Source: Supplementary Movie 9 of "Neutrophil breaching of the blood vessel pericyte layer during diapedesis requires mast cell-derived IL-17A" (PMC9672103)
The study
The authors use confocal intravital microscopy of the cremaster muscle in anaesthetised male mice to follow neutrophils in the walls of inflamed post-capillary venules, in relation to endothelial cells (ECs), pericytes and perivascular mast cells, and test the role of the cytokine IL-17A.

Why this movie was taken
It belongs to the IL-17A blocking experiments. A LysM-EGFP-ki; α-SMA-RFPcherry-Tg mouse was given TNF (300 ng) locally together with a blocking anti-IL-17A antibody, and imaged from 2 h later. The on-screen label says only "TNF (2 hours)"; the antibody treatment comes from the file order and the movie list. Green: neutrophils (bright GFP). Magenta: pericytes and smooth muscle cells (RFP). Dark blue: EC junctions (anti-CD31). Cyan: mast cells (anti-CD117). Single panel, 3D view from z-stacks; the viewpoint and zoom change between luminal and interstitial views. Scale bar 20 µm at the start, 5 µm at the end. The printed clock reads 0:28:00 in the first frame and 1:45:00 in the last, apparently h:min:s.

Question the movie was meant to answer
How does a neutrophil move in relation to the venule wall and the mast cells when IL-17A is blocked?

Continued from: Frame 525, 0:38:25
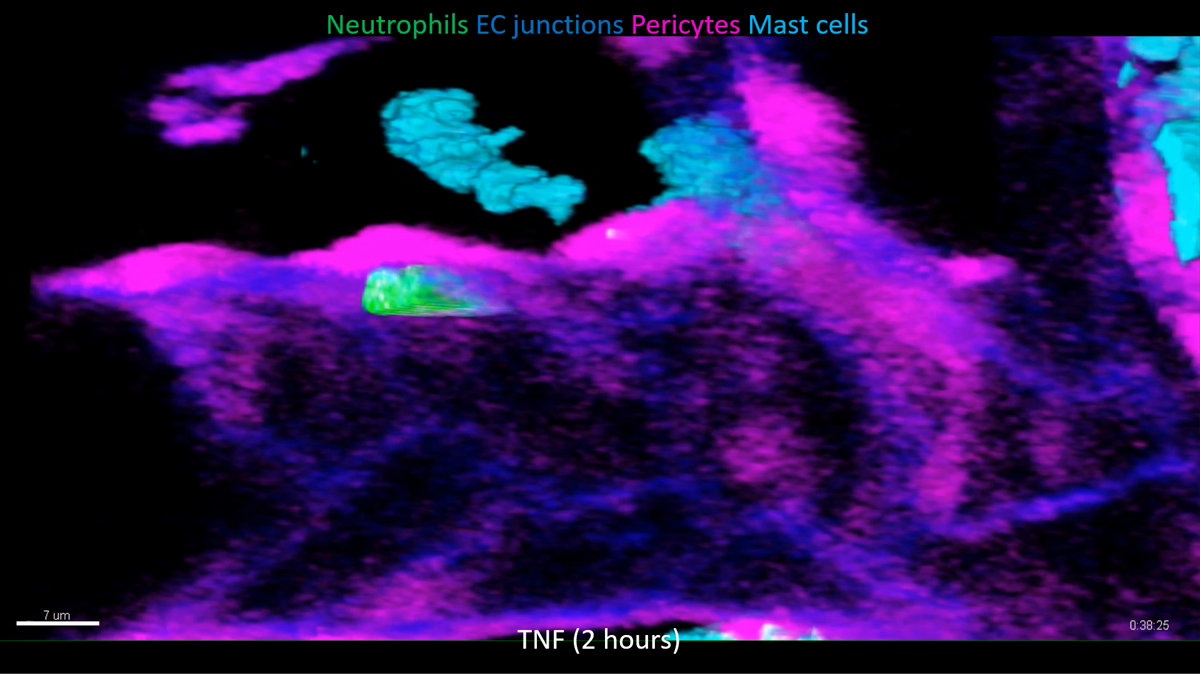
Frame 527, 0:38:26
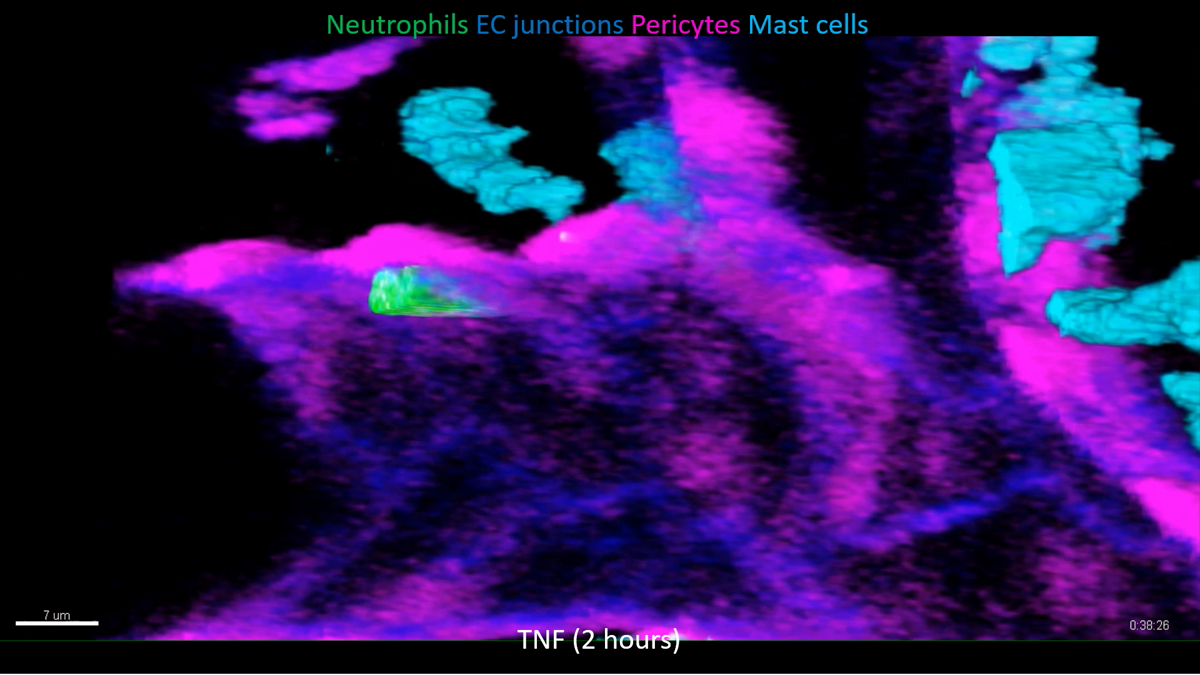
The neutrophil is seen from a new angle in the same stack, still beneath the same thick pericyte body; its slightly shorter outline fits foreshortening, and no crawling could show.

The turn shows instead that the wall beyond the side branch carries a group of mast cells, at least two and probably three, where the last note counted one. One lies broadly against a pericyte, while a neighbour's blunt process ends over a stretch between two thick pericyte bodies where α-SMA is weaker. Mast cells therefore flank both sides of the branch mouth. In other work they can supply mediators locally, so this wall might receive several sources, but CD117 marks the cells and does not report release. No EGFP signal is shown there, though only the selected neutrophil is displayed.

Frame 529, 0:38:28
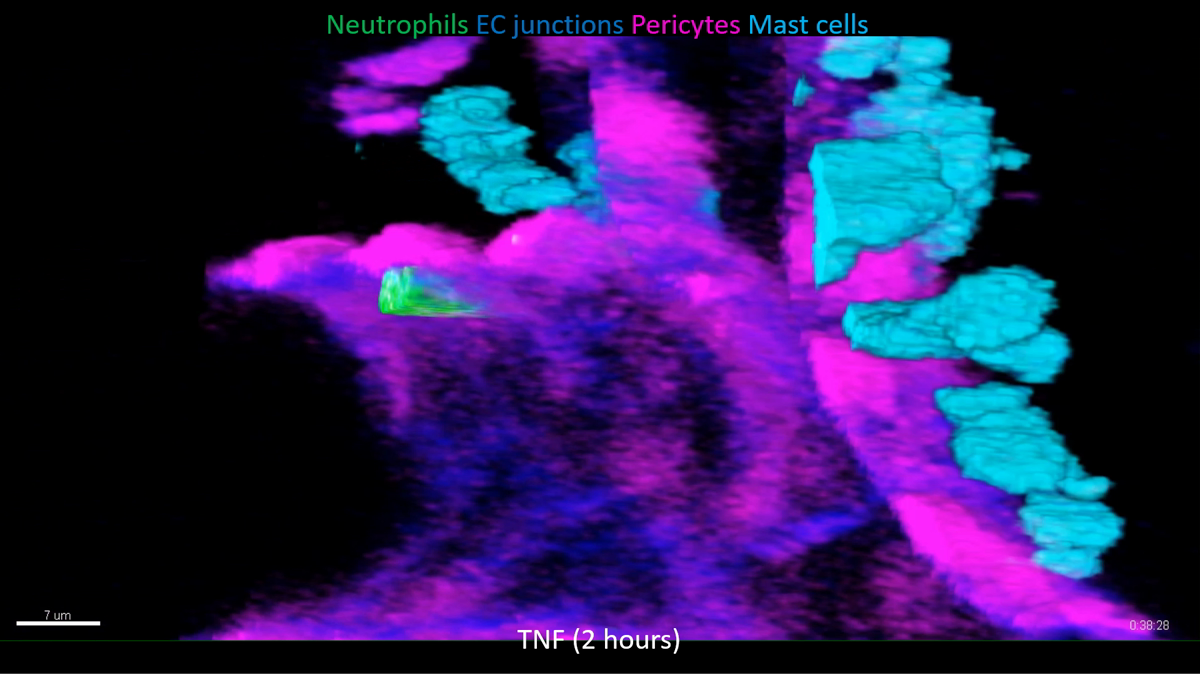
The neutrophil shows no new behaviour, since the view is still turning round one recorded stack. It lies under the same thick pericyte body, its apparent shortening to about 9 µm fits further foreshortening, and its EGFP signal stays inside the α-SMA layer.

The turn brings out the mast cells beyond the branch: at least three, possibly more. The one with the blunt process has its rounded body out in the tissue, the whole cell reaching roughly 19 µm, so it probably contacts the wall mainly through that process. The next lies lengthwise beside the sheath. The uppermost has a flat face that looks cut by the edge of the rendered volume, so the earlier note's broad contact with a pericyte is less secure.

Faint CD117 signal now flanks both sides of the branch's thick pericyte, suggesting that the mast cell there extends behind the branch, though a second cell could look the same.

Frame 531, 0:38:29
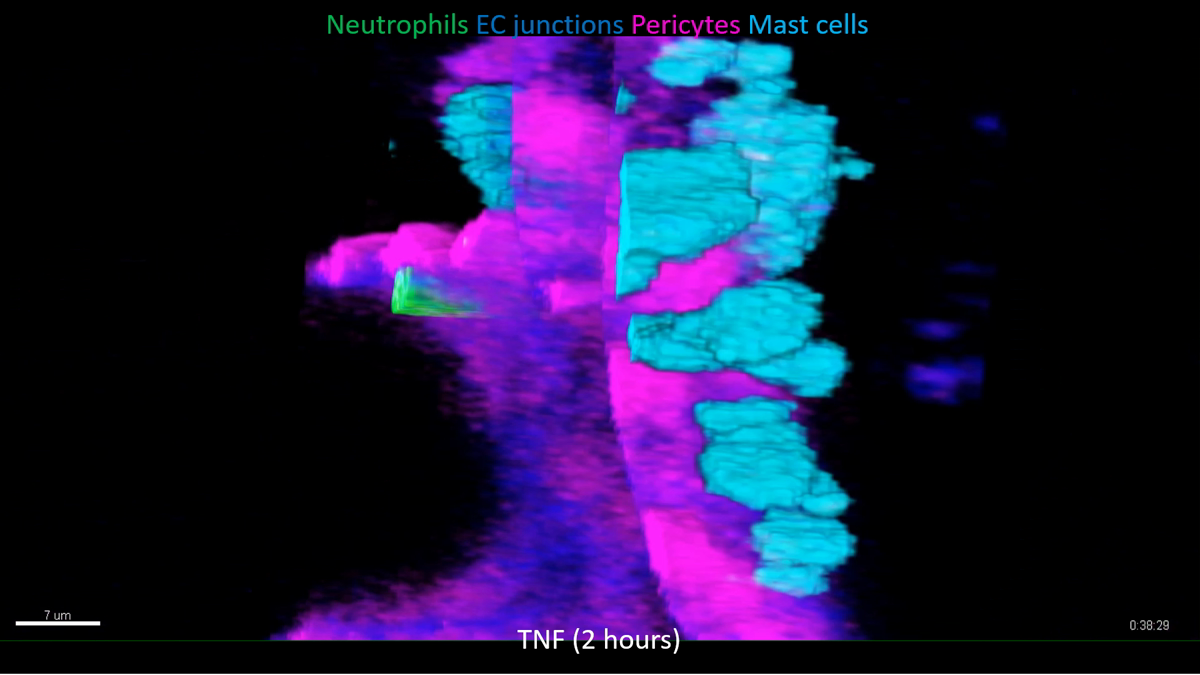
The neutrophil is shown in the same stack from a steeper angle. It remains under the same thick pericyte body, its apparent length of about 8 µm is further foreshortening, and its EGFP signal stays inside the α-SMA layer. The end toward the branch is still veiled, but the turn is now bringing more of the venule wall in line with it, so the veiling is weaker support for a subendothelial position than earlier notes suggested.

The mast cells beyond the branch keep their order along the outer side of the sheath, forming a nearly continuous row. The blunt process of one now also shows a flat, sheer end, so it was probably cut by the edge of the rendered volume, and the earlier reading that it ends at the wall is less secure.

Faint CD31 patches lie well outside the mast cells. They could be part of a nearby capillary or background labelling, and do not indicate neutrophil exit.

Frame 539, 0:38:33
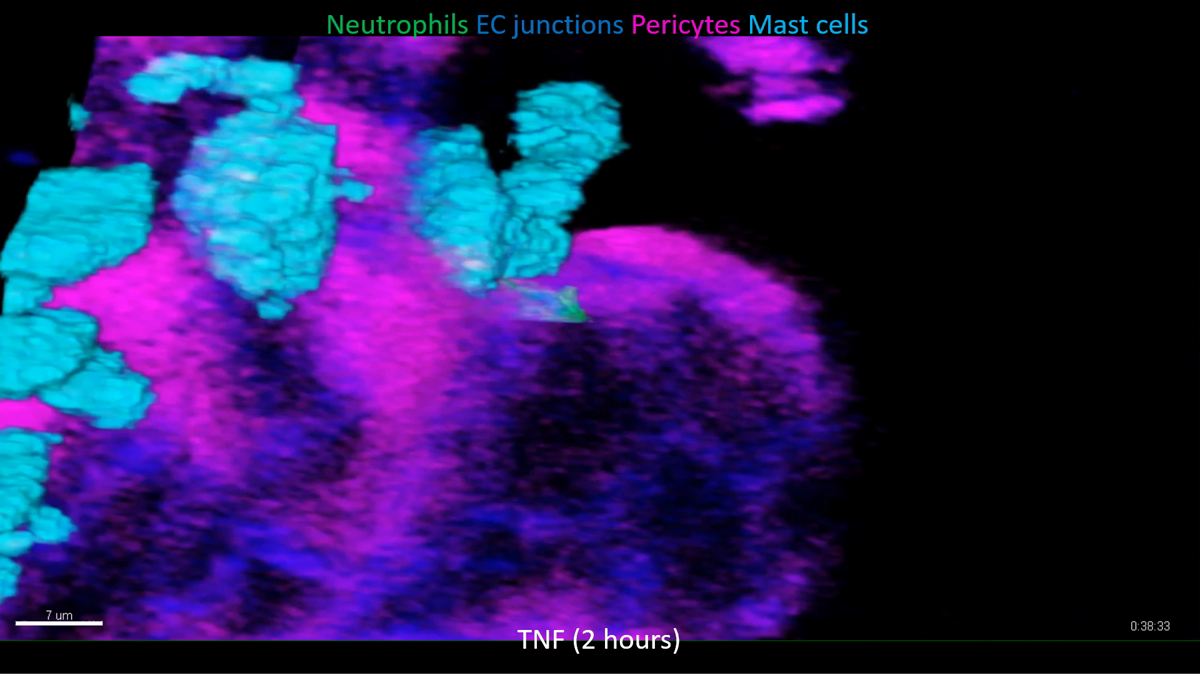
The neutrophil is now viewed from the tissue side, through the outer wall rather than from the lumen, though still in the same recorded stack. It shows as a faint, partly veiled strip about 7 µm long beneath the end of a thick pericyte, brightest away from the side branch. Veiling from this side is expected whether the cell is luminal or subendothelial, so it adds no proof of passage, but no EGFP signal stands clear of the sheath.

From outside, the mast cell signal at the branch resolves into two bodies that converge just above the neutrophil's veiled end, so the CD117 seen on both sides of the branch's pericyte may belong to two cells rather than one. The neutrophil probably lies within a few micrometres of at least one of them, though overlap in depth cannot show contact. A neighbouring mast cell's tapered end sits over a stretch of weak α-SMA between thick pericytes, a possible exit site.

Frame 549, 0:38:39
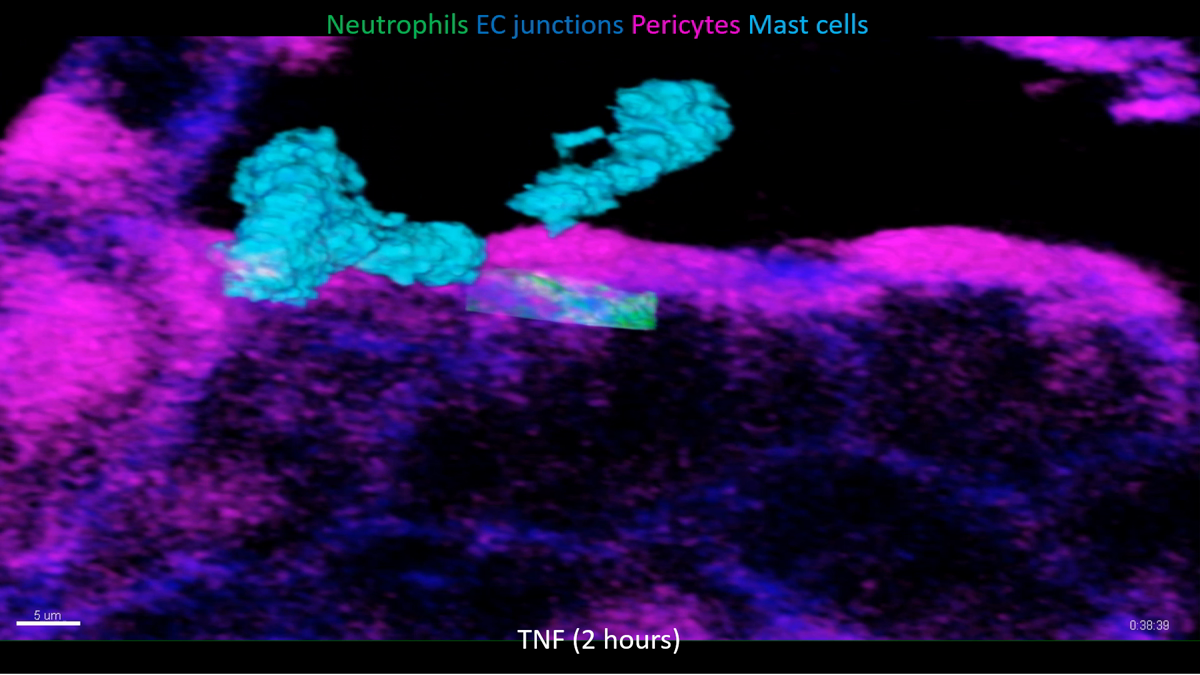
The neutrophil's strip appears to lengthen from about 7 to 15 µm, but this is the turning view undoing the foreshortening of one and the same stack, not spreading. The straight-edged strip also contains CD31 and α-SMA signal, so it is probably a cut-out block of wall. Clear EGFP fills only about 11 µm of it, close to the 12 µm length seen earlier, and remains beneath the thick pericyte; its bright end may be the cut top of a luminal neighbour.

The two mast cells separate in this view, so their convergence in the last note was largely overlap. One extends a low foot along the sheath to the neutrophil's veiled end. The other rises into the tissue, with its tip above the pericyte covering the neutrophil. The bright end faces a thinner, CD31-rich stretch before the next thick pericyte, a possible route out, but no EGFP lies there yet.

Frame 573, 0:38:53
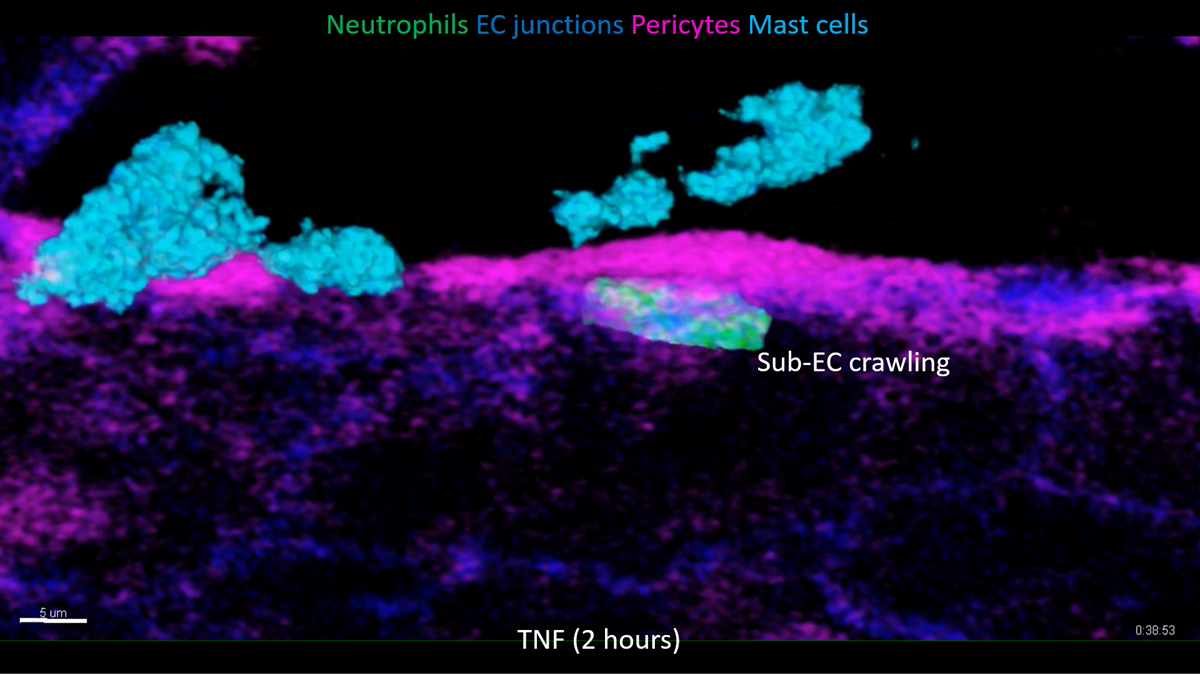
The neutrophil is now at the stage the authors mark as sub-EC crawling, between the endothelium and the pericyte layer, but no crawling has been shown yet: this is still the stack recorded at about 0:38. The label is therefore a reading of its position and of what follows.

The side-on view fits that position: EGFP shows along most of the strip, mixed with CD31 signal and pressed against the inner face of one long, thick pericyte with no visible gap above it. In other work neutrophils leave through gaps between pericytes and not through pericyte bodies (PMC6530229), so it probably has to crawl along this cell before finding a way out.

The turn opens a gap of over 10 µm between the neutrophil and the foot of the mast cell at the branch, and sets the CD31-rich stretch farther off, so the last note's closeness to both was largely alignment in depth. The other mast cell remains close: its broken, tapering tip lies only a few micrometres away on the outer side of the covering pericyte. No EGFP of this neutrophil lies outside the sheath.

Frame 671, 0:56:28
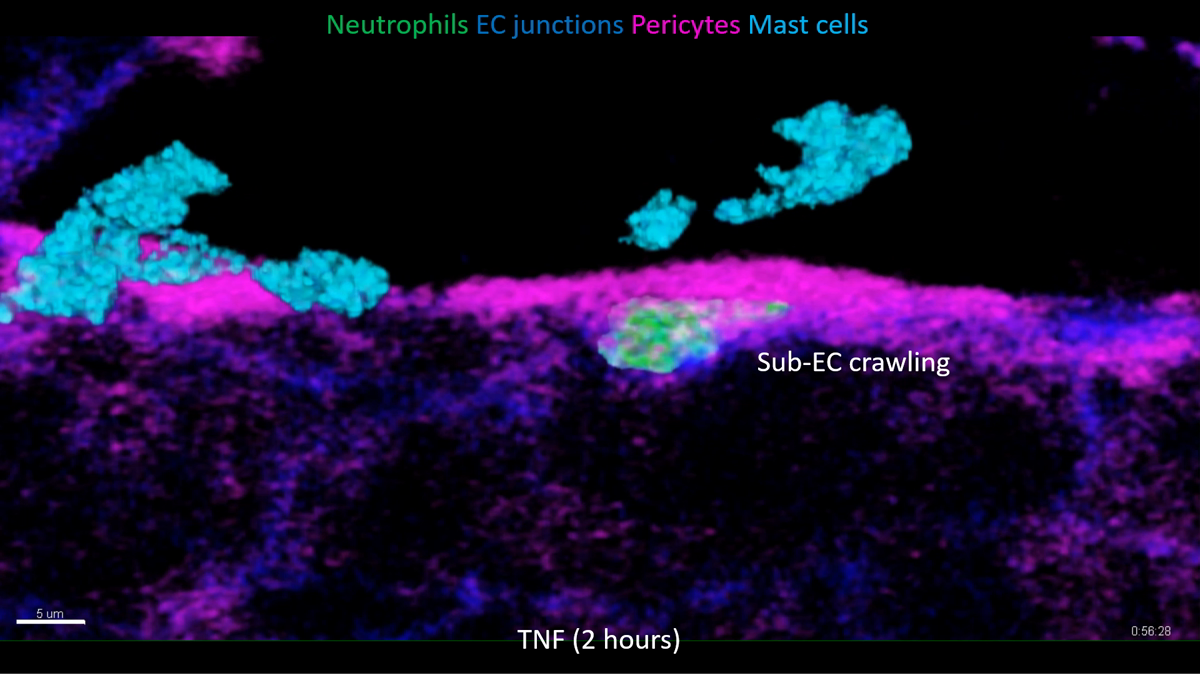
The neutrophil stays beneath the same thick pericyte for these 17 minutes while other neutrophils pass against the lining below it. At about 0:39–0:40 a second EGFP body separates toward the lumen and is cut off by the edge of the display, and by 0:42 it is gone, leaving a compact cell of about 6–8 µm. The earlier 13 µm length therefore probably included a luminal neighbour, and its loss is not contraction. The cell bulges toward the lumen at 0:46. Near 0:48 the signal stretches to about 15 µm toward the mast cell foot, but the uncropped recording (Supplementary Movie 8) shows a bright luminal neutrophil beside it on that side, so most of this extension may be another cell.

From 0:50 to 0:56 the compact body is back in place, with a thin pale strip toward the CD31-rich stretch. The strip's tip keeps the same position, so it may be a cropped piece of wall rather than a probing process. The body's net shift is within about 2 µm, where a subendothelial neutrophil in a TNF venule without the antibody (Supplementary Movie 3) covers about 25 µm in 7 minutes.

The pericyte above stays unbroken and no EGFP lies outside it. This fits delayed movement under IL-17A blockade, but one cell cannot show the cause. Patchier CD117 could be label loss, so it does not establish degranulation.

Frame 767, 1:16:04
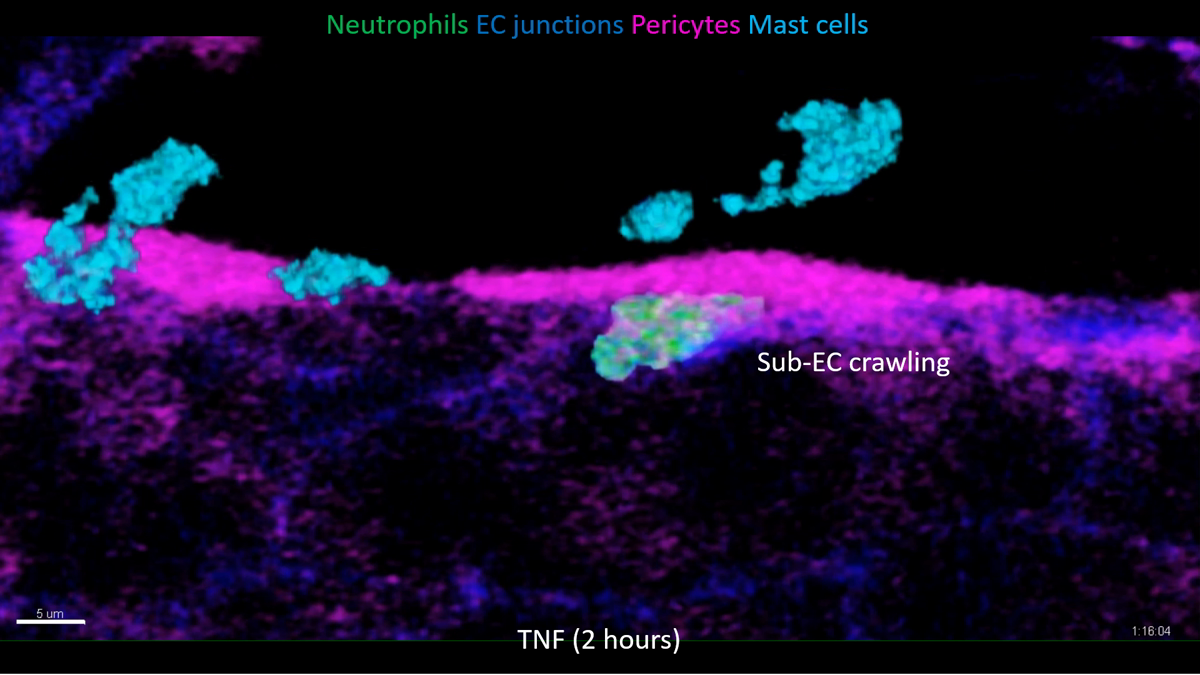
The neutrophil is now effectively held beneath the same thick pericyte, changing outline without travelling. Over nearly 20 minutes the middle of its EGFP-rich body stays within about 2 µm, where crawling at a few micrometres per minute would have carried it tens of micrometres. Its end toward the mast cell foot is less still: it reaches out by up to about 5 µm, for example near 0:57 and 1:11, and comes back each time, ending less than 1 µm from where it started. The body swells toward the lumen near 1:03, flattens near 1:13, and by 1:16 hangs a rounded lobe lumenward.

Probably adhesion anchors the cell while actin protrusion and myosin contraction continue without a lasting front. Some protrusions could instead be luminal neutrophils touching the lining, as one does on the foot side at about 1:10 in the uncropped recording of this venule (Supplementary Movie 8). There a small, CD31-overlaid EGFP patch persists under the pericyte while bright luminal neutrophils come and go below, which supports a subendothelial cell that has stayed put.

The thin pale strip toward the CD31-rich stretch keeps its tip in one place throughout, so it is probably cropped wall signal. No EGFP passes the unbroken pericyte. Mast cells stay put; their further CD117 loss affects every mast cell in view and does not show degranulation.

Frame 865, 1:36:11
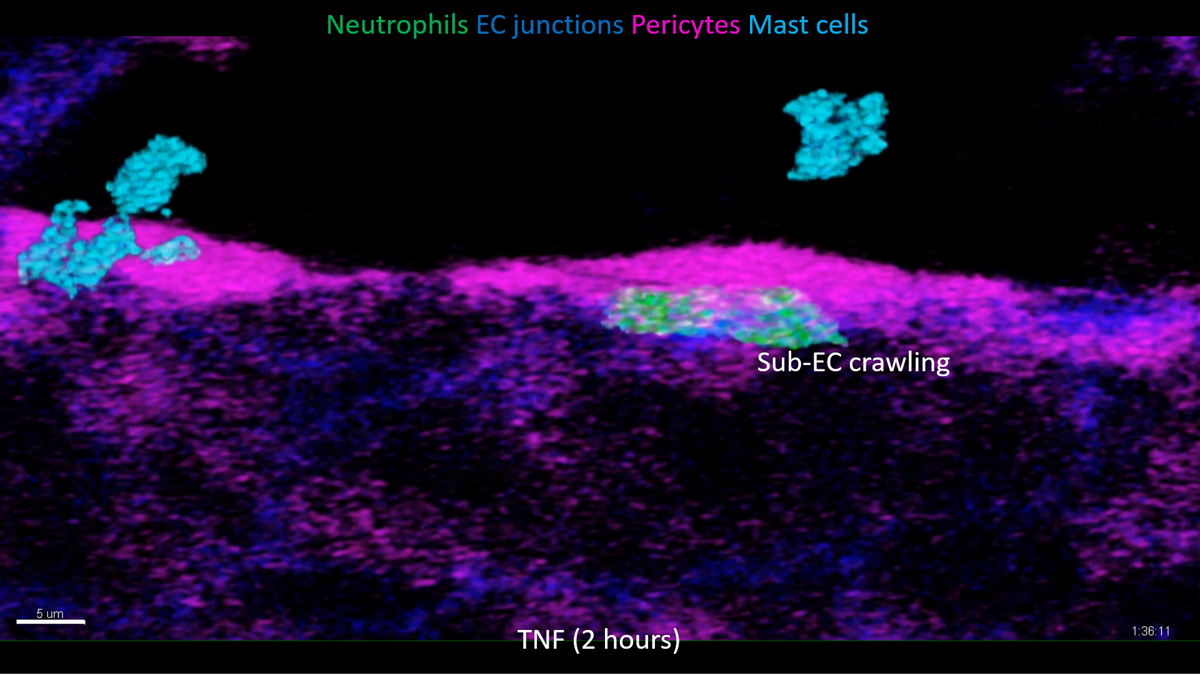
The neutrophil remains confined beneath the same pericyte. Its signal lengthens several times, but each time briefly: to about 20 µm at 1:25–1:27 with lobes both ways, by some 8–10 µm toward the mast cell foot at 1:31, and to about 18 µm at 1:36 with a second EGFP-rich lobe toward the CD31-rich stretch. Between these, at 1:33–1:35, the compact body is back in its old place.

A cell that repeatedly sent out a strong front and lost it could look like this, but a second neutrophil is the likelier reading. The uncropped recording of this venule (Supplementary Movie 8) shows bright luminal neutrophils against the wall directly beside or beneath the cell at 1:25, 1:27, 1:31 and 1:36, and the lobe at 1:31 is nearly a whole cell long and cut off by a straight edge. The recording does not therefore show that this neutrophil has finally begun to travel.

No EGFP passes the α-SMA layer about an hour after entry. At about 1:31 α-SMA dims and CD117 disappears almost everywhere, then both return by 1:33, so that is a dim stack and not a response. The mast cell foot, shrinking steadily since about 0:48 along with every other mast cell's CD117, is no longer detected by 1:35. This is better explained by label loss than degranulation.

